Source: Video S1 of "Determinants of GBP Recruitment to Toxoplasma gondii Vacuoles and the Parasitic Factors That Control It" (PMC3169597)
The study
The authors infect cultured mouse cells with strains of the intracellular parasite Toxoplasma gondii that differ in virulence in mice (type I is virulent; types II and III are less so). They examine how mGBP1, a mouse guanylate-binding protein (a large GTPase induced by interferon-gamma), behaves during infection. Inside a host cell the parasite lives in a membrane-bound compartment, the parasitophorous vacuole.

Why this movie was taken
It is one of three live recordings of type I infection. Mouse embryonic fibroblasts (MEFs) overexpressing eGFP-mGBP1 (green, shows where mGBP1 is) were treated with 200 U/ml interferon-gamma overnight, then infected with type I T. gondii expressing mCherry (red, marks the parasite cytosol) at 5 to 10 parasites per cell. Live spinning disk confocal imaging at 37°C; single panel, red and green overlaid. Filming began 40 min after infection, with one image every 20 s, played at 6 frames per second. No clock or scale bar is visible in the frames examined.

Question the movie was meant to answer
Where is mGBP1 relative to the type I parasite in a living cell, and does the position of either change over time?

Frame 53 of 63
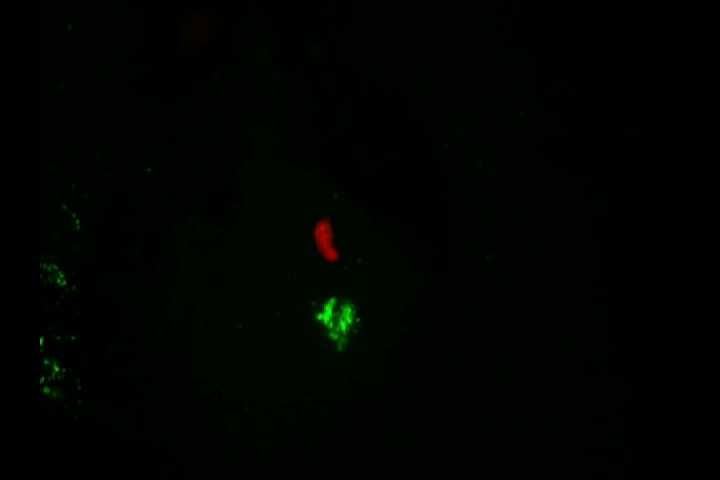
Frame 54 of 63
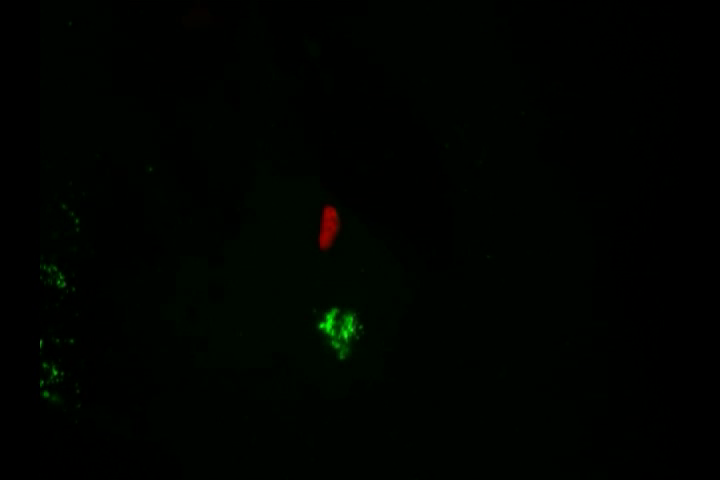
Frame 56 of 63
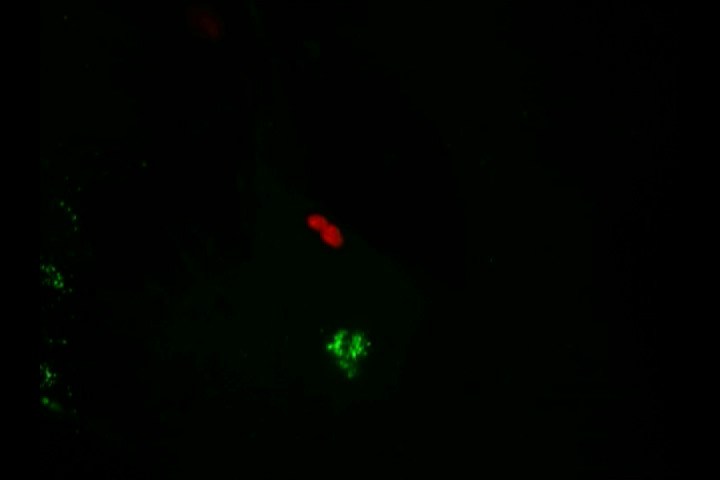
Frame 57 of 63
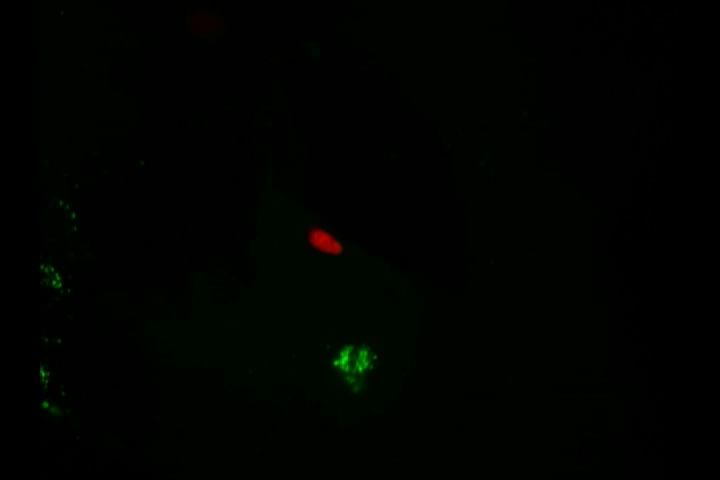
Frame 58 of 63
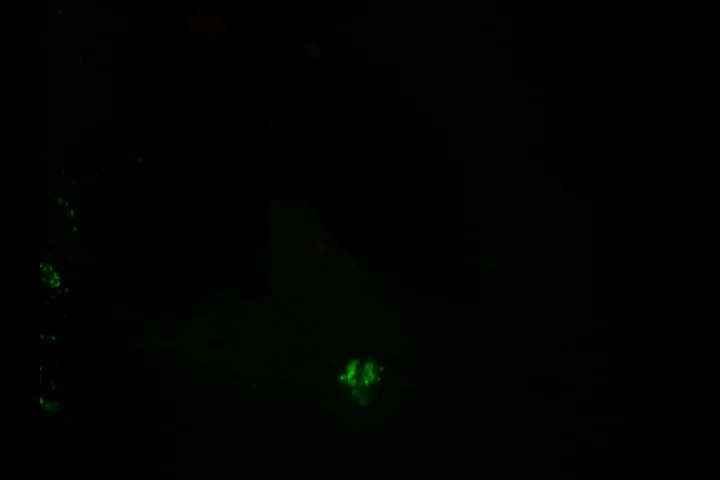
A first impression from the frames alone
A second constriction moves along a parasite that hardly advances. Seen: the leading end forms a beak in frame 55, a neck divides the body in frame 56 and the body is a single oval in frame 57. The parasite as a whole barely moves while the host interior and shell slide away. Inference: the retracting host may pull an opening back over an anchored parasite, in effect extruding it. The parasite could instead be crossing the plasma membrane actively, or re-entering the same host and forming a new vacuole. The frames cannot give the direction of crossing.

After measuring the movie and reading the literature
Freed parasite pinches again before leaving view
In one recorded escape, a Toxoplasma parasite that has burst out of its tagged compartment shows a second narrow waist for a single frame two minutes later, beside its shrinking host's edge, and drops out of focus within 40 seconds; what pinched it was not tested.

No test in this movie can show what pinched the parasite: there is no membrane marker, no inside/outside label and no z-stack. What follows rests on one parasite in one escape.

Toxoplasma narrows when it forces itself through a tight ring, as is well described for entry. Here a parasite bursts from its mGBP1-coated vacuole in frame 50 with a waist. The first reader saw a second one moving along the body in frames 55-57 and suggested that the retracting host may extrude it.

The second waist is real, in frame 56 only. Of 10 scored frames of this parasite, a two-sided notch test picks exactly two: 50 (4.2/2.2 px) and 56 (4.1/2.3 px). In the other movies it picks 3 of 308 shell-free object-frames, all with a touching or overlapping neighbour. A cruder score did not separate frame 56 from 55. The frame 55 beak is a tapered tip, so a moving ring is not shown.

The parasite lags the host at first, moving about 3 and 7 px while the shell moves 9 and 13, but then 12 against 17. It is not anchored. It also lies projected inside the host outline, within 6 degrees of parallel to the margin in frame 56, which argues against being pulled across the lateral edge. By frame 58 it is out of the plane while shell puncta stay sharp. A blur follows the host in 58-61, but the parasite reappears 35 px away from it in frame 62, so that track is uncertain.

My best guess is passage through a host barrier, probably the plasma membrane, by parasite motility (0.4). Bending and tilting is close behind (0.3): the notches are unequal, the body turns about 30 degrees and its length changes. Internal obstacles, host-driven extrusion and re-entry are less likely but open.

There is no repeat: 0 of 2 escapes in S2 show a clear second waist, though 45 s sampling could miss one, and S3 escapes were not followed frame by frame.

The source paper reports vacuole escape and departure from dying hosts. Neither the passages read nor Figures 1-5 and S1 show the waist. An earlier study describes apparent active escape from a necrotic host. What remains new is one brief shape change on a reported event: of modest interest, and no evidence for a new mechanism.

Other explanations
1. Bending, rolling or tilting of a gliding parasite (about 0.3). FOR: unequal notches, about 30 degrees of turning from 55 to 56, bent frame 53, length 38, 43, 35 px in 55-57. AGAINST: notches on both sides, absent from isolated parasites elsewhere apart from 3 of 308 object-frames with neighbours. Missing test: z-stack.
2. Host retraction pulling an opening over an anchored parasite (about 0.1). FOR: beak-to-neck displacement (15,-3) px resembles the shell's (12,5), while the parasite moves (5,-5). AGAINST: two points, one only a dim beak; body nearly parallel to and projected inside the lateral margin; it covers about 77% of the shell's downward step in 56-57, so is not anchored to the dish. A dorsal opening is not excluded. Missing test: membrane label.
3. Re-entry into the same host (about 0.08). FOR: body constriction marks entry in published work. AGAINST: no evidence it was outside beforehand. Missing test: RON marker.
4. Squeezing past nucleus, fibres or another internal obstacle (about 0.12). No marker for or against.

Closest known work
Nearest: PMC3169597 (source; passages read). Same event and outcome class: escape from an mGBP1 vacuole, some parasites leaving a dying cell. New here: only the brief second waist.
PMC2629126 (passages read): a parasite apparently escapes its necrotic IFN-gamma-treated host 'by active movement'. Differs: uncoated vacuole; no body waist in passages read.
PMC5101828 (passages read): constriction times entry; host membrane ruffles and tubes can squeeze, turn back and release parasites. Differs: entry, chiefly motor mutants, membrane markers.
PMC6893294 (abstract and passages read): body and nuclear constriction at the entry junction. Differs: entry.
PMC10973475 (passages read): egress from and shedding of GBP2-coated vacuoles when iNOS is inhibited. Differs: macrophages, 20 min sampling.
PMC2563030 (passages read) and PMC11934331 (word search for 'constrict', no match): no such waist found.

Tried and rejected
Host GFP exclusion as an inside/outside test: background only about 4-7 grey levels, unusable. First all-movie neck score: dominated by shells, overlaps and ragged tips, and it did not single out frame 56. Second version still caught overlaps. Replaced by a two-sided notch test that recovers the visible waist in frame 50 and finds frame 56. Extrusion across the lateral margin: disfavoured by geometry. Tracking the blur in 58-61 as the parasite: left open because of the jump at 62. Eight literature searches were made; they cannot show absence in print. Frames 54-57 margin columns near the parasite were noisy, so only columns clear of it were used.

